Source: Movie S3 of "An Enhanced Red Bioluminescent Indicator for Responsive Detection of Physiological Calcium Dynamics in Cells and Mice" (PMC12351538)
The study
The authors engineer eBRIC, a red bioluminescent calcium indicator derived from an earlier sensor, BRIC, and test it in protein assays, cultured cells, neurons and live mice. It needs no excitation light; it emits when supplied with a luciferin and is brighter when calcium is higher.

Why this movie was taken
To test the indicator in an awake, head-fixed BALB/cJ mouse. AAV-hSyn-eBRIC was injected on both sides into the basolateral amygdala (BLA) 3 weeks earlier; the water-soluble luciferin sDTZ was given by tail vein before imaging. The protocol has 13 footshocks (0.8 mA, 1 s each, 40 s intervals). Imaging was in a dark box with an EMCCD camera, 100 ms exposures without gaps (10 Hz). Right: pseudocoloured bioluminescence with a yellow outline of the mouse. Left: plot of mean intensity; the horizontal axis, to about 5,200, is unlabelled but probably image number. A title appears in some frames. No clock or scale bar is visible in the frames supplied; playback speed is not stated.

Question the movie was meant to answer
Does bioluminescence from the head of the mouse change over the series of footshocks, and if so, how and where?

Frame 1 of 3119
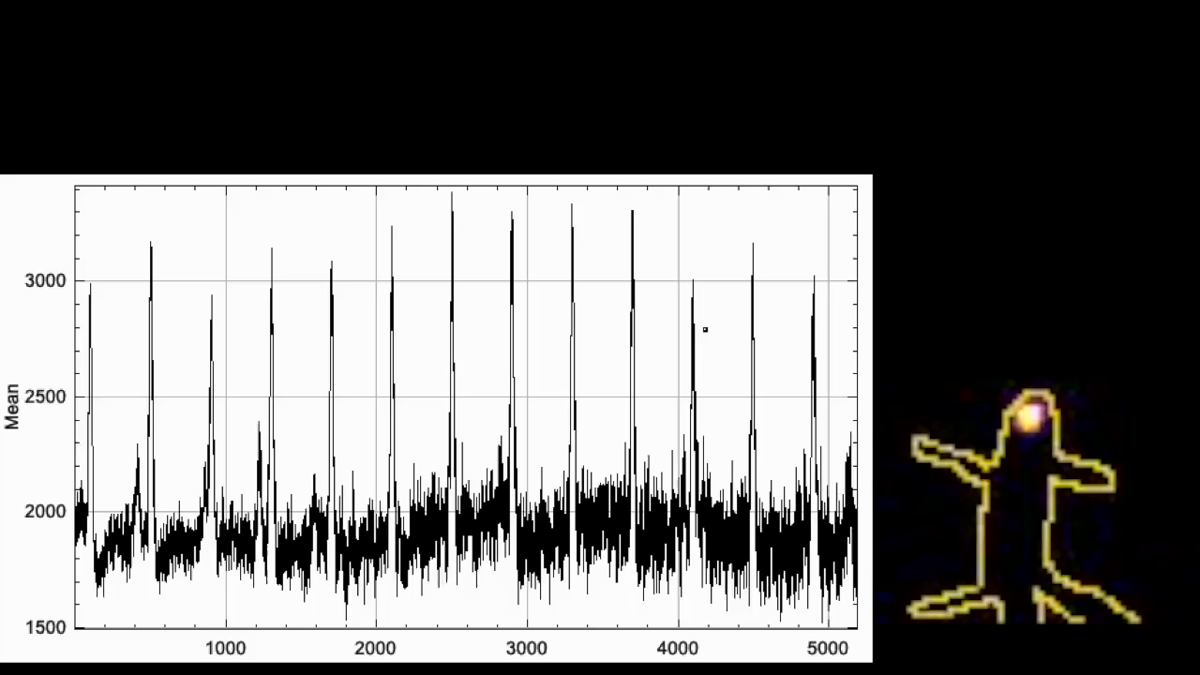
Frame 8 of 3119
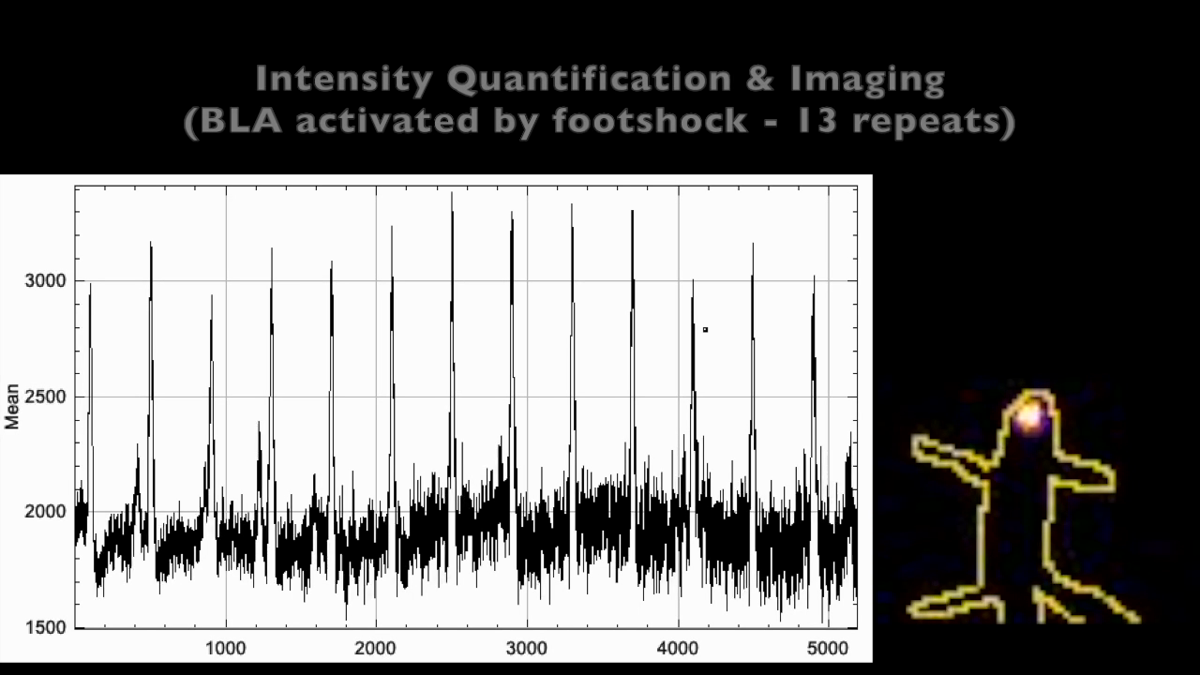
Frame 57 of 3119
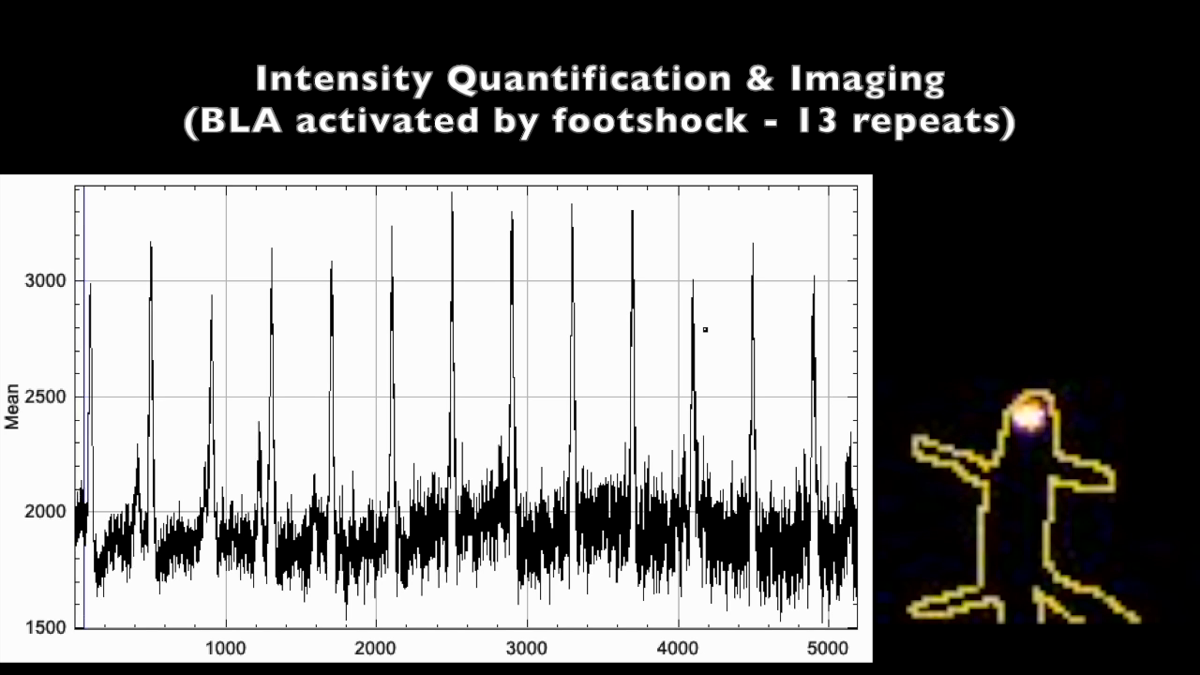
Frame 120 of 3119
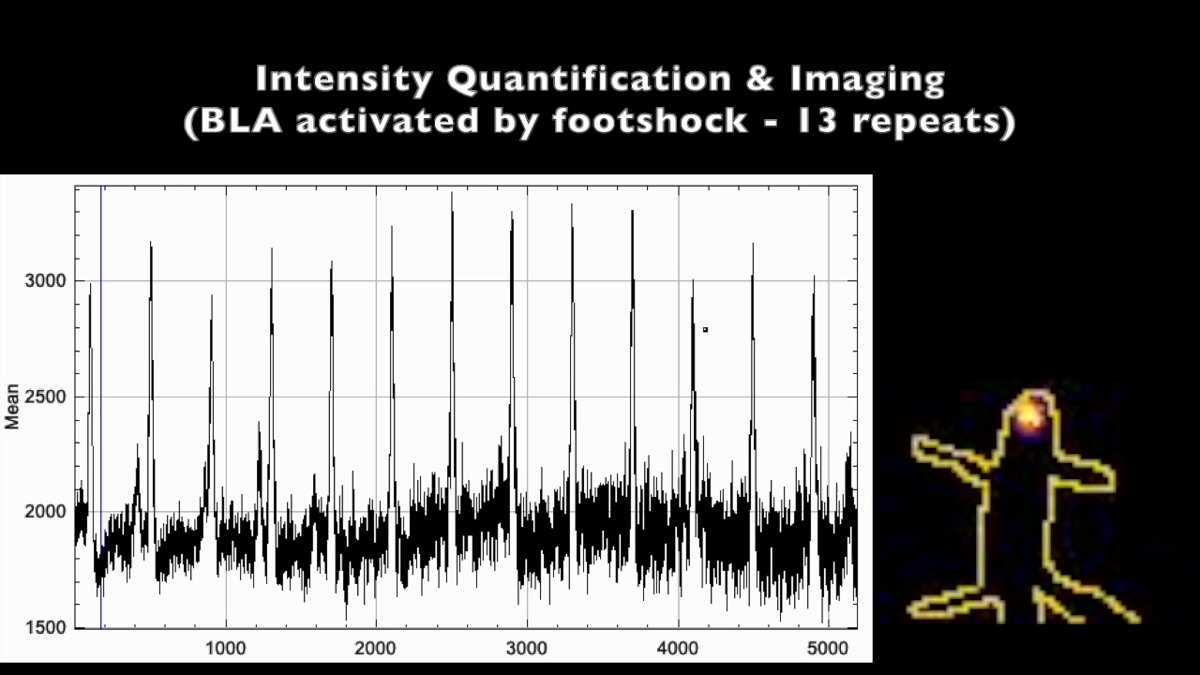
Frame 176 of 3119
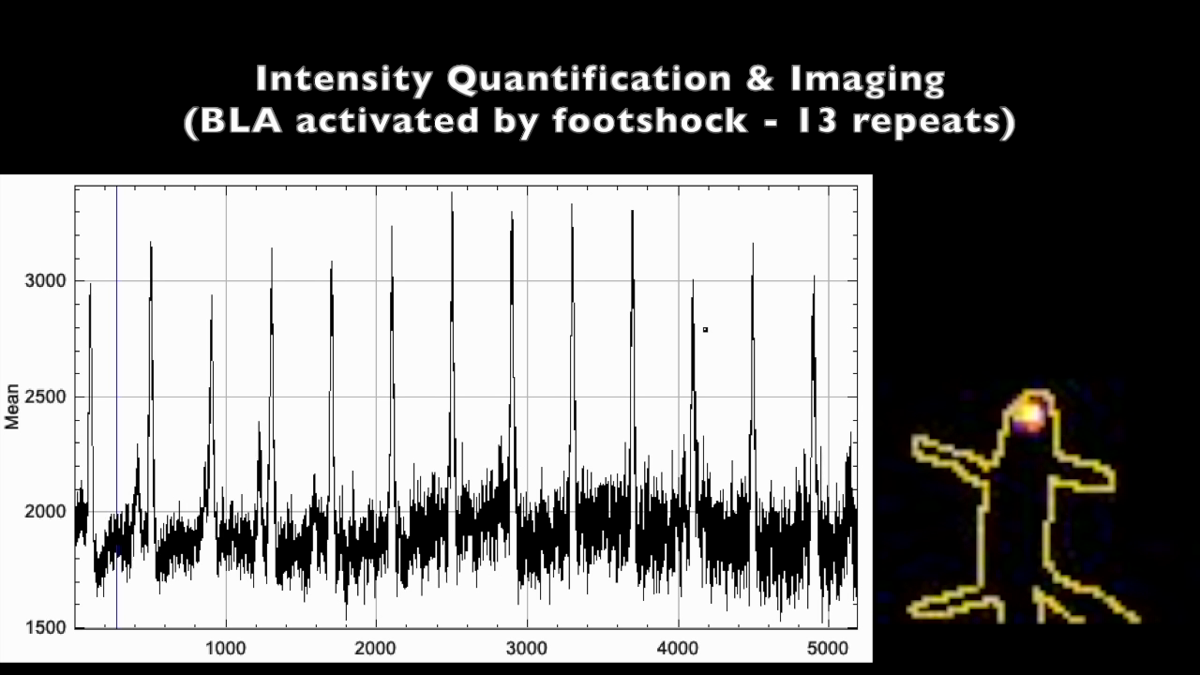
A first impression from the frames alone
Noise about doubles at constant mean brightness, so a fall in luciferin-driven photon output is probably hidden by rescaling. Seen: baseline jitter widens gradually to about twice its first-interval size. The resting glow becomes grainier in the images and kymograph, while mean brightness stays near 1,850-2,000. Established: relative shot noise scales as the inverse square root of photon number, and tissue scatter smooths real structure from deep sources. Inference: if shot noise dominates, a doubling implies roughly fourfold fewer detected photons by the end, so absolute shock increments would shrink while relative ones look stable. This changes how 'no habituation' should be read: it is a ratio, and a rescaled one.

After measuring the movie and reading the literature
Growing graininess is probably fading light, digitally rebrightened
In one mouse, the head glow gets about twice as noisy over nine minutes while its average brightness stays flat, most likely because the injected luciferin is running out and the images were rescaled to cancel the fade, a correction this laboratory has described before.

A luciferase sensor glows only while its luciferin lasts. This mouse received one dose of sDTZ and was imaged for almost nine minutes, yet its plotted baseline hardly falls. The first reader saw the baseline grow noisier instead and suspected a concealed fade.

What could not be tested comes first. Raw counts and dark offset are unavailable, so neither the fall in photons nor the rescaling of this stack is shown directly.

The noise rise itself is real, in one mouse. Across 13 inter-shock windows the trace SD climbs from 57 to 128 units by windows 11-12, then reads 102 in the short last window; means stay at 1,833-1,970. Image pixel SD rises from 20.6 to 38.8 with no final drop. Both rise in 9 of 12 steps.

The noise looks like photon counting. Light from the deep amygdala is blurred by tissue, so calcium changes or movement should be shared across the glow. Distant pixels are uncorrelated late (0.000), although the interval on shared covariance is wide (-35 to 41, against a pixel variance of 1,745). Slow scatter in the trace does not grow, and the late trace is near-white.

Repetition is mixed: 1 of 2 other movies. Movie S1, HeLa cells whose plotted traces were corrected for substrate decay, shows three- to fourfold growth at matched brightness. Movie S2 does not: at matched brightness its late noise is about flat or falling. The published BREP control also shows no obvious widening by eye, but its brightness and smoothing are unknown.

The literature supplies a mechanism. The 2025 Methods defer to 'an established procedure'. The group's 2022 paper, with the same 13-shock protocol, masked the stacks and rescaled them with a monoexponential, naming footshock imaging. sDTZ retains about 7% of peak after 15 min in mouse brain, a half-life near 235 s if single-exponential. Variance here doubles in 193-292 s depending on the measure: compatible, not a precise match.

Consequences are limited. Multiplicative rescaling leaves dBL/BL0 unchanged if background was properly subtracted, and that ratio is the right calcium readout when substrate changes. Late peaks would simply rest on fewer photons. The paper claims a 'consistent' response and I found no claim about habituation. Fig. 5B shows the widening band uncommented.

Verdict: observation confirmed; the rescaled fade is the likeliest explanation (about 88%) but inferred. It is ordinary, and the correction is documented by the same laboratory. Unscaled counts would settle it.

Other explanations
1. Real rise in fast, asynchronous calcium fluctuation (about 5%). Tissue scatter should make it shared across pixels; no sharing was detected and slow scatter does not grow, but the interval on sharing is wide. The lack of obvious widening in BREP would fit this rival, though BREP may simply be brighter or smoothed.
2. Movement, breathing or blood-flow changes (about 3%). Expected to be shared and coloured in time; same evidence against.
3. Display or compression artefact (about 2%). The effect is also in the plotted trace and in Fig. 5B.
4. Camera gain or read-noise change at constant photon output (about 2%). No setting change reported.

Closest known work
PMC9270435 (opened), nearest: same group, same 13-shock protocol with BRIC and ETZ; describes background subtraction, masking so that background is not amplified, and monoexponential rescaling for footshock imaging. Differs: 1 s exposure, other indicator and luciferin; noise growth not quantified in the passages read. What is left as new is only the measured size of the noise growth in this one recording.
PMC11744661 (opened): sDTZ brain signal about 7% of peak at 15 min; BREP in hippocampus, no calcium readout.
PMC7871415 (opened, passages): ImageJ bleach correction methods; noise amplification not discussed in the passages read.
PMC10976037 (opened, passages): exposure and SNR at depth, not this effect.
PMC3561409 and PMC13639341 (EMCCD noise; not opened).

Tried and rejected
Dark surround as a test of rescaling: no clear change, but clipped near zero and probably masked, so uninformative. Inferno lookup inversion: colour residual about 53 units and 22% saturated; its rise in pixel relative SD (0.25 to 0.41) is only indicative (first attempt crashed). Whole-stack temporal noise in Movies S1 and S2 is confounded by calcium changes; brightness-matched residuals replaced it and removed the apparent repeat in Movie S2. Adjacent-column scatter in the trace is affected by the upscaled plot, so longer lags were used.

